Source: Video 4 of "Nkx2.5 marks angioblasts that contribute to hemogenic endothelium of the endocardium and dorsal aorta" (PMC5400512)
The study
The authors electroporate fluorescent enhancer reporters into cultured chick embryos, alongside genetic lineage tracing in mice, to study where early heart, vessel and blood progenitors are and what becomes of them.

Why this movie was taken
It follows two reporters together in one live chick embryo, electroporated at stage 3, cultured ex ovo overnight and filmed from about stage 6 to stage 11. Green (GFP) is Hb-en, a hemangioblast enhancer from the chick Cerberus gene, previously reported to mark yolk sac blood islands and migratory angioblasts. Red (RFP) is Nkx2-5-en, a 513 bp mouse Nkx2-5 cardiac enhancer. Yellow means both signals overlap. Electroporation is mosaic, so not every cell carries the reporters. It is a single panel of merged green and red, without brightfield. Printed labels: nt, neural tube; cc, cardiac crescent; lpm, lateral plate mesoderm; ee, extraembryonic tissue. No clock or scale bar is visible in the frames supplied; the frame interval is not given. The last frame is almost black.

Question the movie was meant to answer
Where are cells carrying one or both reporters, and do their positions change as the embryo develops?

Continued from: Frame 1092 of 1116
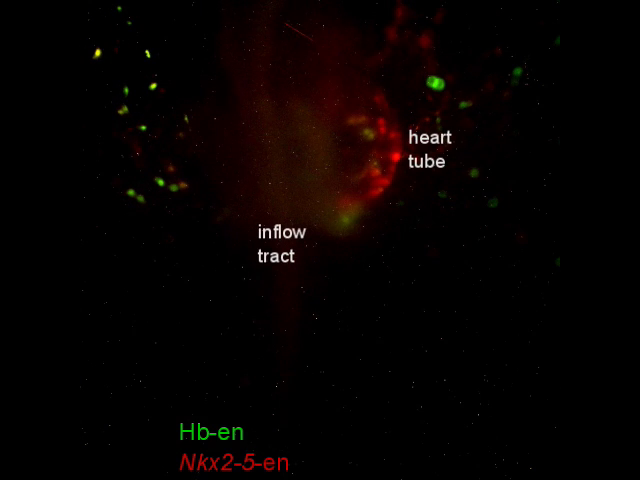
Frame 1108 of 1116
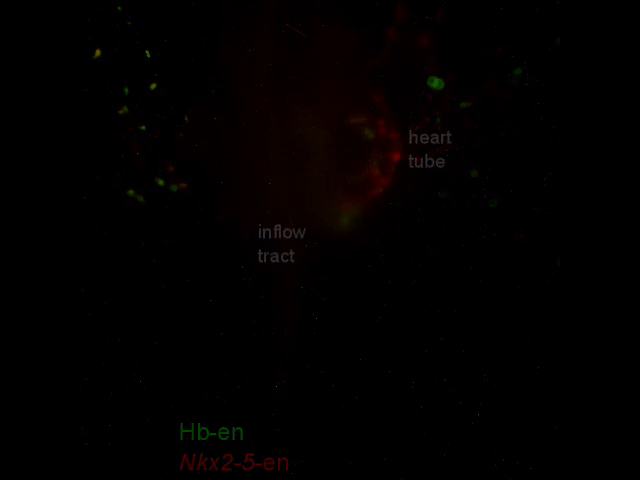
The embryo shows no biological change over this interval. The Nkx2-5-en cells of the heart tube wall, the double-positive or Hb-en-rich cells inside it, the patch at the inflow end and the scattered cells on both sides keep their places and shapes while both reporters dim together. The printed labels fade in step, so this is the movie fading out, not enhancers shutting down, reporter loss or cell death.

The movie therefore answers the question only in part. Cells with one or both reporters do change position, and some with Hb-en activity end up in or over the heart tube and its inflow, while others lie outside the heart or left the field toward the yolk sac side. Much of that travel was shared with neighbouring tissue, so folding and spreading probably carried many of them. Cell shape changes and a few relative displacements suggest some individual motility as well. Whether double-positive cells become endocardium, vessel or blood would need depth, fate markers and lineage tracing.

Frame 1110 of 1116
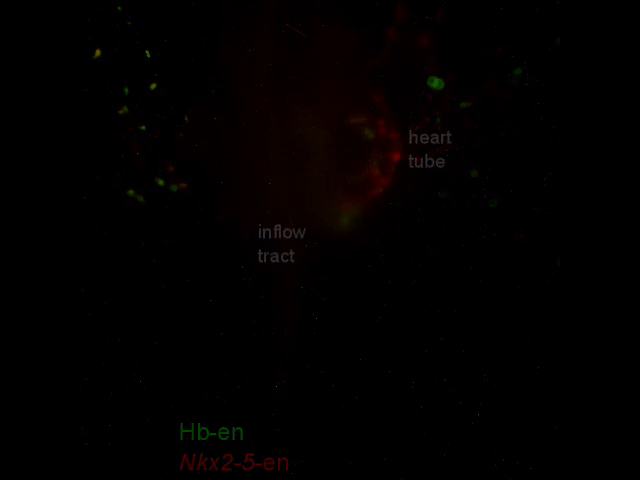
The embryo shows no biological change over these two frames. The Nkx2-5-en wall of the heart tube, the Hb-en-rich or double-positive cells inside it, the patch at the inflow end and the scattered cells on both sides all keep their places. Both reporters and the printed labels dim further together, and the cells that remain detectable keep the same balance of Hb-en and Nkx2-5-en. This supports the earlier reading of a fade-out of one held time point rather than enhancer shutdown or cell loss. The Hb-en pair lateral to the heart looks less clearly divided, but at this light level that is loss of detail, not the two bodies rejoining.

The held view therefore adds nothing on how cells reached the heart or the lateral tissue, and the choice between active migration and carriage by folding stays open.

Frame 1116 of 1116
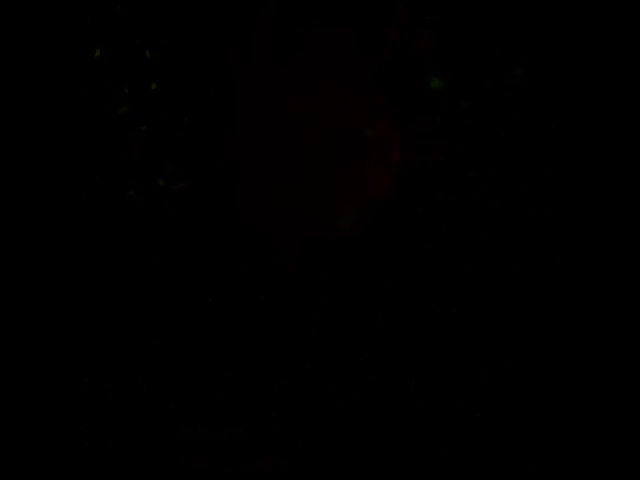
The embryo shows no biological change in these last frames. The Nkx2-5-en wall of the heart tube, a double-positive or Hb-en-rich cell inside it, the patch at the inflow end and the brightest cells on both sides stay exactly where they were while everything, including the printed labels, fades to near black. Fainter lateral cells drop out first because they fall below detection, not because they die or leave. Several Hb-en cells across the midline now look double-positive, but colour is unreliable at this light level, so this is not evidence that they have switched on Nkx2-5-en.

The last informative state therefore remains the earlier held view: Nkx2-5-en cells mainly in the heart wall, and cells with Hb-en activity in or over its interior and inflow as well as outside it. How much they migrated rather than being carried by folding tissue, and what they become, stays unresolved here.

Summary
Mesoderm on one side of the chick embryo sorts into a heart and a lateral population of vessel-like cells, while whole tissues fold and spread. With no clock, times are frame numbers within about stages 6–11. Until about frame 457 one time point is held: cells with mainly Nkx2-5-en lie by the crescent, with one bright double-positive cell at its medial edge, and double-positive cells are commonest in the posterior lateral plate. From then to 542 the labelled sheet moves anteriorly, and the crescent cells converge on the midline. From 588 to 656 the neural folds close, somites appear beside them, Nkx2-5-en cells and the medial double-positive cell fold into a blurred mass, and posterior mesoderm spreads outward. By 734 this mass forms a bright focus containing that cell, and lateral Hb-en cells form cords, probably early vessels. By 908–930 the heart tube bulges, probably beginning to loop, with an Nkx2-5-en wall and Hb-en-rich or double-positive cells inside, where endocardium would form. The last time point is held from about 943, then fades out.

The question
Partly. Positions clearly change. Double-positive cells begin mainly in the posterior lateral plate (212); posterior ones later move outward, some leaving the field (604–734). Two can be followed to the heart: the medial one enters the forming heart mass with its Nkx2-5-en neighbours (604–734), and a lateral one approaches the midline while an Hb-en-rich neighbour does not (734–908), then stays at the inflow. Nkx2-5-en-only cells come to dominate the heart wall, while Hb-en-only cells remain largely lateral, with some near the inflow or where dorsal aortae form. From 470 to 733 double-positive cells on average move like nearby cells, differing by under 2% of a typical step, so tissue carriage explains most travel, including that toward the yolk sac. From 734 to 794 they lag slightly inward, consistent with some individual movement, but the advancing heart may contribute. Directed migration is not demonstrated; depth and lineage are unresolved.

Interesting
1. Vessel-like contacts are reversible. Processes, arcs and cords form and break up (604–794), which could mean angioblasts test partners before stabilising a plexus. I am moderately sure, because overlap can mimic contact. Membrane reporters with confocal time-lapse, before and after VEGF inhibition, would test this.

2. Lateral Hb-en cells become rounder after the cord stage (734 to 908–948). This could be remodelling, detachment or blood-cell rounding. I have low confidence, because defocus rounds cells and one later re-elongated. Depth-resolved tracking, then staining for endothelial and blood markers, would separate these.

3. A cell may lose Nkx2-5-en while keeping Hb-en if it stays outside the heart. One lateral cell, followed throughout, starts double-positive and loses about three quarters of its Nkx2-5-en signal (750 to 930) while Hb-en stays near the display maximum; the double-positive cell at the inflow keeps both until it blurs. Double-positive cells also fall from about half to a quarter of detected lateral cells (656 to 930). I am fairly sure of the loss in that one cell but not its cause, since reporter dilution or focus could contribute and cells leave the field. Single-cell tracking with a destabilised reporter and a constitutive co-electroporated label would test it.

